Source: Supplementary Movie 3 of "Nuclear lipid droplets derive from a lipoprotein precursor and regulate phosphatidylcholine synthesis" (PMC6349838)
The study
The authors ask how lipid droplets (LDs) arise in the nucleus of liver-type cells and what they do. They use Huh7 human hepatocarcinoma cells, given oleic acid plus tunicamycin (an ER stressor) to load them with LDs. Nuclear LDs can lie in the nucleoplasm or inside the lumen of the type I nucleoplasmic reticulum (NR), an inward extension of the inner nuclear membrane.

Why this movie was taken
To follow an LD and the membrane around it in a living cell, apparently after oleic acid and tunicamycin are washed out (inferred from the text; the caption gives no details). Three panels: left, RFP-LBR (red), a transmembrane protein marking the inner nuclear membrane and NR; middle, EGFP-tagged perilipin (perilipin-3 in the text; green), an LD-binding protein; right, merge. LDs have no separate stain. A white arrow marks a site of interest. Spinning-disk confocal, 41 frames, 2 min apart, printed clock -42 to 38 min; time zero is not defined in the text available. Scale bar 2 µm.

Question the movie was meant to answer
How do the LBR signal and the perilipin signal around the marked LD behave over time, and how do they relate to each other?

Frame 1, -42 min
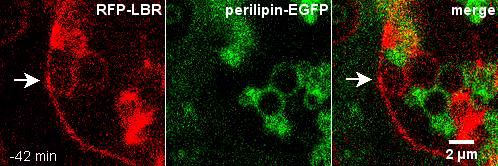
These liver-derived cells are storing excess oleic acid as lipid droplets (LDs), neutral-lipid cores wrapped in a phospholipid monolayer, under ER stress from tunicamycin. Hepatocytes normally load lipid into the ER lumen to build lipoproteins. Because that lumen is continuous with the space inside the nuclear envelope and type I NR, an LD there stays separated from the nucleoplasm by inner nuclear membrane. LBR, anchored in that membrane, reports the barrier. Perilipin, a soluble protein that binds exposed LD surfaces, can report whether a droplet is accessible from the cytosol or nucleoplasm. The movie therefore tests whether enclosure and coating are linked at one site.

At −42 min, LBR traces the nuclear rim and outlines two adjoining round profiles just inside it by the arrow. Neither carries a clear perilipin ring, which fits LDs still enclosed in NR lumen, although without a lipid stain their contents are inferred. Deeper within the nuclear outline, perilipin coats several round, dark-centred profiles that lack a matching LBR ring, as expected for droplets lying bare in the nucleoplasm; cytoplasmic droplets in a nuclear infolding are not excluded by one optical section. Perilipin also gathers in patches beside the marked profile, so the protein is close by but does not coat it. Brighter LBR patches probably mark folded or stacked membrane.

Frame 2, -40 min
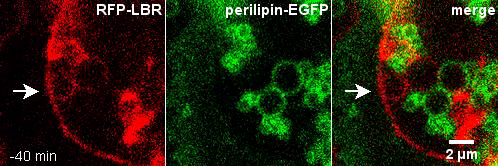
The marked droplet site still appears closed. LBR continues to trace the rim and the faint inner boundary of the profile by the arrow, and perilipin still draws no ring there. With perilipin abundant on droplets only a micrometre or two away, its absence is better explained by an intact membrane barrier than by a local shortage of the protein, although the profile's lipid content remains inferred. The LBR outline of the adjoining, deeper profile is fainter and patchier, but one noisy optical section cannot separate membrane loss from slight drift in focus.

Next to the LBR-rich fold above the site, the perilipin patch now resolves into small rounded profiles with darker centres. It is therefore probably a cluster of small coated droplets rather than a pool of free protein; they could lie in the nucleoplasm or in cytoplasm pressed into the folded envelope. The larger coated droplets deeper inside keep their arrangement, so their coats are stable over two minutes.

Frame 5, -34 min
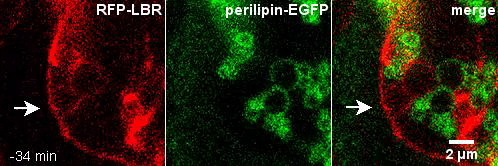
The marked droplet site stays sealed, and the inner nuclear membrane around it now reads as a nearly complete wall about 2 µm across. LBR closes into a ring beside the nuclear rim at −38 and −36 min. By −34 min the whole profile has slid about 1 µm along the rim, away from the LBR fold, while the large coated droplets deeper in stay in place, and its LBR turns diffuse. A moving, perhaps tilting compartment is likelier than rupture. LBR around the deeper neighbour also returns, so its earlier faintness was probably not membrane loss. A third, smaller LBR-lined profile shows between the fold and the marked site, so several NR compartments probably lie side by side here.

Perilipin forms no ring at the marked site at any of these time points, even though a coated droplet lies almost against its inner side. This strengthens the barrier reading: perilipin can presumably reach the nucleoplasmic face of this membrane but not the lipid surface inferred behind it. The coated droplets persist in much the same arrangement. Perilipin is about a third weaker at −34 min on both large droplets and in the cytoplasmic haze alike, so this dip reflects the recording of the whole frame rather than loss of coat.

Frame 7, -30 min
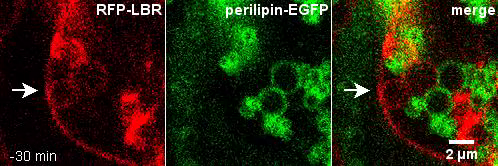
The marked droplet site remains enclosed and uncoated. LBR still outlines the profile against the nuclear rim, as a fairly clear ring at −32 min and a fainter, grainy one at −30 min, when the site starts to slide back toward the LBR fold. The compartment is therefore mobile along the envelope and keeps its wall while it moves. Perilipin draws no ring there, although it coats a small droplet just beyond the profile's inner side. Twelve minutes of this proximity without coating favours a lasting barrier, but does not prove that the wall is complete outside this section.

Perilipin recovers on both large deeper droplets and in the cytoplasm together, which confirms that the dip at −34 min was not perilipin leaving one coat.

The LBR-rich fold above the site changes too, as the rim band and an inner patch progressively join into an arch over part of the small coated cluster. The nuclear membrane there is probably bending or sliding around these droplets, though a fold tilting into the optical section would look similar.

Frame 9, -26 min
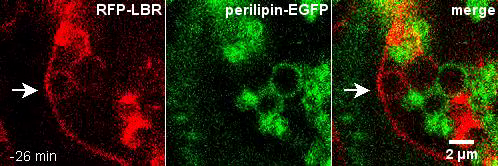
The marked droplet site remains sealed and uncoated, now for 16 minutes. LBR again resolves into a nearly complete ring at −26 min, pressed against the nuclear rim, so the faint, grainy outline at −30 min was not the start of membrane loss. The site has slid back along the rim to near where it lay at −38 min, still without a perilipin ring, while the small coated droplet stays close to the profile's inner side. The deeper neighbour behaves alike: LBR traces much of its circumference at −28 min and mainly its upper arc at −26 min, without a perilipin coat. Two adjacent enclosed sites excluding the protein favour a shared luminal compartment type, though not necessarily one connected lumen.

Both large coated droplets dim at −28 min and recover at −26 min, in step with the cytoplasmic haze, so the swing is again frame-wide and their coats are probably steady.

The LBR arch over the coated cluster opens at −28 min and rejoins by −26 min, so my earlier reading of progressive joining was too strong: this fold is fluctuating or moving through focus.

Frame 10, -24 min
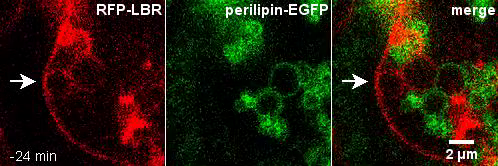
The marked droplet site stays sealed and uncoated, now for 18 minutes. LBR still walls it off against the nuclear rim, and the deeper neighbour now shows a fuller LBR outline than at −26 min, so its loss of all but the upper arc there was not membrane breakdown. Perilipin rings neither profile, although the small coated droplet remains close to their inner sides, which continues to favour a membrane barrier over a shortage of coat protein.

Perilipin falls on both large coated droplets, most on the upper one, whose ring becomes grainy; the cytoplasmic haze drops by about half at the same moment. A loss shared with the cytoplasm is not what uncoating would produce, since released protein should brighten its surroundings. In the perilipin-rich cluster deeper still, a rounded profile with a darker centre is easier to make out, probably another coated droplet coming into the section rather than a new one forming within two minutes.

The LBR fold above the site is again compact rather than arched, consistent with its earlier fluctuation.

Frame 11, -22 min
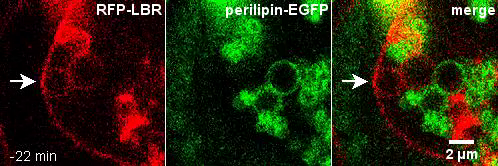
The marked droplet site remains sealed and uncoated, now for 20 minutes. LBR still outlines it against the nuclear rim, more grainily than at −24 min, and traces the deeper neighbour faintly, while perilipin rings neither.

Both large coated droplets brighten together: the upper regains a sharp, nearly complete perilipin ring and the lower one's strengthens too. Because they rise and fall as a pair, there is no sign that they exchange coat protein or lose it separately.

Perilipin also brightens on most coated clusters and in the cytoplasmic haze at once, and spreads over the hazy LBR signal above the fold. A rise this widespread within two minutes, reversing the fall at −24 min, reflects the recording of the whole frame rather than new recruitment. The overlap above the fold probably reflects coated droplets and folded membrane stacked in depth. That the enclosed profiles stay unringed even when perilipin is recorded this brightly fits the barrier reading.

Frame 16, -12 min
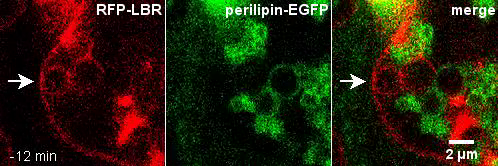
The marked droplet site stays enclosed and uncoated, now 30 minutes into the movie. LBR around it sharpens and blurs between time points but is a distinct ring again at −12 min. LBR also closes more completely around the deeper neighbour from −18 min, then persists with some fading. Its membrane is therefore probably intact, with a better-centred section revealing more of the wall; new membrane wrapping is possible but not needed. Neither profile gains a perilipin ring.

Perilipin still coats both large droplets nearby. The lower one's ring is sharpest at −18 to −16 min and faint by −12 min, when perilipin is weaker by a similar fraction on the upper droplet and in the cytoplasmic haze. Such shared dips have reversed before, so neither release nor bleaching is needed to explain this one.

The LBR fold narrows above the site, while a fainter LBR strand reaches toward the deeper profile. This could be the NR's connection to the nuclear envelope, although overlapping membranes would look similar. The coated cluster now separates more clearly from the bright fold, so some earlier overlap was probably stacking in depth.

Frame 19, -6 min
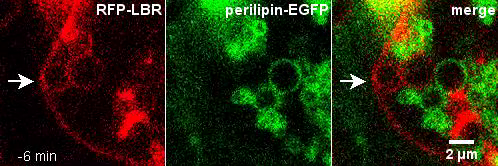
The marked droplet site stays enclosed and uncoated, now for 36 minutes. LBR at its inner wall turns diffuse at −10 min, then outlines it again by −6 min, grainily but against the same stretch of nuclear rim. The deeper neighbour's LBR outline fades and returns in parallel, so neither site shows lasting membrane loss, and neither gains a perilipin ring.

Perilipin dims on nearly all coated droplets at −10 min, then brightens on all of them by −6 min, when the upper large droplet's ring is sharp and nearly complete and the lower one's is clear again. The cytoplasmic haze follows the same course, so most of this swing is frame-wide and not coat turnover. The lower droplet's dark core also fills in at −10 min, which suggests a small shift in depth as well. With perilipin this bright on neighbours, the bare marked profile still argues for a barrier.

At −6 min a faint, hazy perilipin patch appears beyond the upper large droplet, where none was visible before. It is probably a coated droplet lying just outside the section.

The LBR strand from the fold toward the deeper profile blurs and reappears, which fits a persistent membrane connection but does not prove one.

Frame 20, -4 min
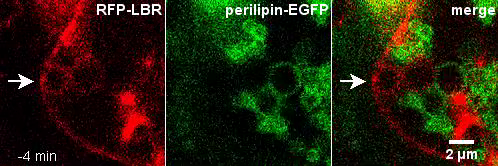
The marked droplet site stays enclosed and uncoated, now for 38 minutes. LBR still bounds it against the nuclear rim as a grainy ring about 2 µm across, and perilipin draws no ring there. LBR around the deeper neighbour turns diffuse, with only parts of its wall traceable. The same outline has faded and returned several times, so this is not yet evidence that its membrane is opening, and perilipin has not entered to coat it.

Perilipin dims again on most coated droplets and in the cytoplasmic haze, and the upper large droplet keeps mainly a thin upper arc of its coat. Meanwhile the bright LBR patches deeper inside become more compact and sharply bounded, so the optical section may also have shifted slightly; perilipin release is not needed to explain the dimming. The hazy patch beyond the upper droplet persists and is more compact, as expected if a coated droplet is nearing the section. The coated cluster beside the fold now appears as a curved band around a darker gap, probably the same droplets cut at another level.

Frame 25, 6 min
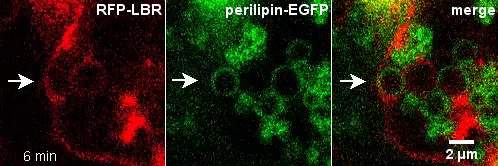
The barrier around the marked droplet has probably failed, exposing its surface to soluble perilipin. At −2 min LBR still closes around the site and perilipin is absent; at 0 min perilipin surrounds the whole droplet. This first ring is already about four fifths as bright as at 2 min and then holds steady, about 2 µm across like the LBR profile before it. Coating this fast suggests binding of existing protein to an exposed monolayer, not new synthesis, and supports the inference that the profile holds a lipid droplet.

LBR loses the site's wall in the same two minutes. Along the side facing open nucleoplasm its contrast falls to about a third at 0 min, while the nuclear rim and the neighbour's free wall are unchanged, so fading or bleaching cannot explain it. The gap itself is not resolved. At 6 min a short, bright LBR hook appears at the rim just below the droplet, possibly retracted wall membrane, though it is seen at one time point only.

The deeper neighbour still excludes perilipin and LBR outlines it again by 6 min, so the breach is local. Another coated droplet, beyond the large one, sharpens gradually from haze into a ring by 4 min, as expected of movement into the section; the marked droplet's abrupt coating is different.

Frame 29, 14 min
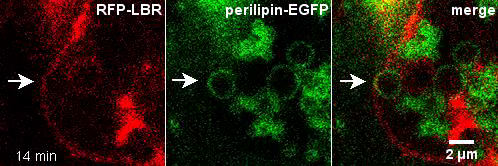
The marked droplet stays exposed and coated, now for 14 minutes, so perilipin binding is sustained rather than a brief flash. Its ring dims at 8 to 10 min and is distinct again at 12 to 14 min. The large upper droplet's ring dims at the same time, and the lower one's dark core fills in, so a shift in depth is likelier than release and resealing. The droplet has not drifted away: its outer side still lies against the nuclear rim, where perilipin and LBR overlap.

LBR now runs past the droplet mainly as a single rim. Along the side facing open nucleoplasm no wall has come back, although the LBR signal is weak overall, which makes the loss of barrier membrane look lasting. The bright LBR hook at 6 min is gone by 8 min. It may have been wall membrane folding back before it flattened or left the section: in another nucleus of this study, the LBR ring around a droplet opens and shrinks within minutes to a bright patch on one side. A passing fold of the rim would look similar.

LBR around the deeper neighbour becomes hazy, yet perilipin still does not coat it. Faint LBR alone therefore does not signal exposure; coat recruitment is the more reliable indicator.

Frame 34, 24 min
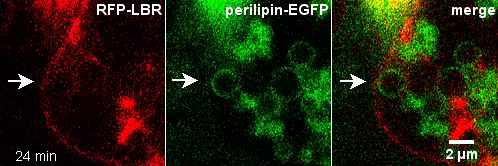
The marked droplet has settled into its exposed state. Perilipin has now coated it for 24 minutes, and the droplet stays about 2 µm across beside the nuclear rim, with no visible sign of resealing, shrinkage or fusion. Its ring is strongest at 16 to 18 min and about a third weaker by 24 min, but the coats on the large neighbouring droplets and the cytoplasmic haze change by similar fractions, so the variation is frame-wide and perilipin turnover is not needed to explain it.

The deeper neighbour provides the main new evidence. LBR outlines it again at 16 to 18 min and at 24 min, so its haziness at 14 min was not lasting membrane loss, and perilipin still forms no ring there. Two touching sites thus remain in opposite states, which argues that the breach did not spread through a freely shared lumen. LBR between them probably belongs largely to the neighbour's wall, although a remnant of the marked droplet's own membrane cannot be excluded. The LBR rim still runs past the coated droplet, consistent with exposure toward the nucleoplasm while the outer side of the nucleus stays bounded.

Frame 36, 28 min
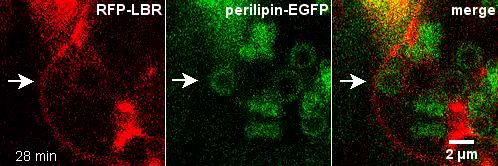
The marked droplet remains exposed, with perilipin now on its surface for 28 minutes. Its coat is a crisp, complete ring at 26 min, so the weaker signal at 24 min was not perilipin leaving. By 28 min the ring is thicker, hazier and slightly smaller, as expected if the section now cuts nearer the droplet's top or bottom; shrinkage is not needed to explain it.

Other coated droplets change at the same moment. The large one beyond the neighbour fades, the perilipin cluster below separates into two bands, and a crowded patch deeper inside resolves into rings. Such a coordinated change within two minutes favours a shift in depth over coat remodelling, although the small droplets may also have rearranged.

LBR still partly outlines the neighbour, grainily, and perilipin still forms no ring there. The two touching sites therefore keep opposite states even as the section changes, which supports a lasting, local breach. The LBR rim continues past the marked droplet, with no inner wall clearly restored.

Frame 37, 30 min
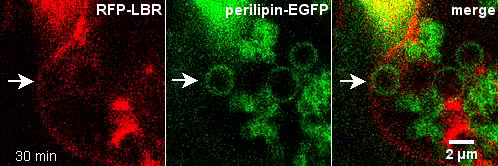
The marked droplet remains exposed and fully coated, now 30 minutes after perilipin first ringed it. Its coat is again a thin, complete ring, back to about 2 µm across. The smaller, hazier ring at 28 min was therefore an off-centre section, not a shrinking droplet.

Perilipin also sharpens on the large droplet beyond the neighbour, and the two bands below it give way to irregular clumps. Those bands were probably a passing view of the cluster, so they do not show that its droplets had separated. Because perilipin brightens on deeper clusters and in the haze by the LBR fold at the same time, a return in focus fits better than new recruitment.

The neighbour still excludes perilipin, leaving a dark gap between two ringed droplets. LBR around it and along the rim is now grainy, so the case for an intact wall rests mainly on that missing coat. No LBR wall has visibly re-formed around the marked droplet.

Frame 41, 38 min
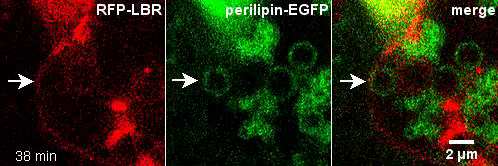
The marked droplet ends the movie still exposed, with perilipin on its surface for 38 minutes since the coat first appeared. At 34 min LBR draws the nuclear rim as a smooth line past the droplet and also outlines the deeper neighbour, yet shows no wall along the droplet's free side, and the perilipin ring is complete. Faint labelling alone cannot easily explain the missing wall, which supports lasting local loss of inner nuclear membrane, although the opening itself was never resolved. The neighbour's returning LBR outline also restores the direct evidence for its wall that was weak at 30 min, and perilipin still does not ring it.

By 38 min the marked coat is thinner and patchier, but perilipin also weakens by a similar fraction on the large droplet beyond the neighbour, so release is unlikely.

The droplet has probably passed from NR lumen to nucleoplasm without leaving the nuclear edge. In other work, nucleoplasmic LDs recruit and activate CCTα, which controls the rate of phosphatidylcholine synthesis, and perilipin-3 can displace it and so hold that synthesis back (PMC8846306). Exposure could therefore open the droplet to both the enzyme and its competitor; this movie shows only the perilipin.

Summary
Hepatocyte-type cells can form LDs inside the ER-nuclear envelope lumen, where inner nuclear membrane, marked by LBR, separates them from the nucleoplasm. Perilipin binds LD monolayers it can reach, so it reports exposure. From −42 to −2 min, LBR outlined the marked profile against the nuclear rim at most time points, even while it slid about 1 µm along the rim and back. Perilipin never ringed it, although it coated droplets a micrometre or two away, which favours an intact barrier over a shortage of coat protein. At 0 min perilipin ringed the whole profile, supporting its identity as an LD, and LBR lost the wall on its free side in the same two-minute interval. The ring lasted to 38 min while the droplet stayed about 2 µm wide beside the rim. Its dips matched dimming on other droplets, so release is unlikely. The touching deeper neighbour kept excluding perilipin, and LBR still outlined it at 34 min. The membrane probably opened locally, moving one droplet from NR lumen to nucleoplasm.

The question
The signals are opposed: LBR walls off the marked droplet while perilipin is absent, and perilipin coats it once that wall is lost. Perilipin's behaviour is clear: no ring up to −2 min, a complete ring at 0 min, nearly full strength by 2 min, and rings to 38 min. LBR is weaker and dims by about half over the movie, but its loss is abrupt and local: from −2 to 0 min the wall's contrast falls to about a third, while the nuclear rim and the neighbour's free wall do not change, and it does not recover. A bright LBR hook beside the droplet at 6 min may be retracted membrane. The gap was not resolved, two-minute sampling cannot order rupture and coating, and this is one droplet.

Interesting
The two touching droplets kept opposite states for 38 min. Their lumens may be separate, or the breach may be confined by close membrane contact. I am fairly sure of the difference, not the cause. Correlative electron tomography after coating could show the gap and any connection.

Another perilipin-ringed droplet appears beyond the large coated one. It is absent at −12 min, a hazy patch at −6 min, and sharpens into a ring between 0 and 8 min. That gradual focusing favours movement into the section over new exposure, with moderate confidence, and contrasts with the marked droplet's coating in one step. Fast z-stacks with a lipid dye would decide.

The exposed droplet did not drift from the nuclear rim. Remaining membrane, a lipid bridge or crowding may hold it. Its position is clear, but tethering is a guess. Tracking its motion before and after exposure, with a luminal ER marker and electron tomography, would test this.

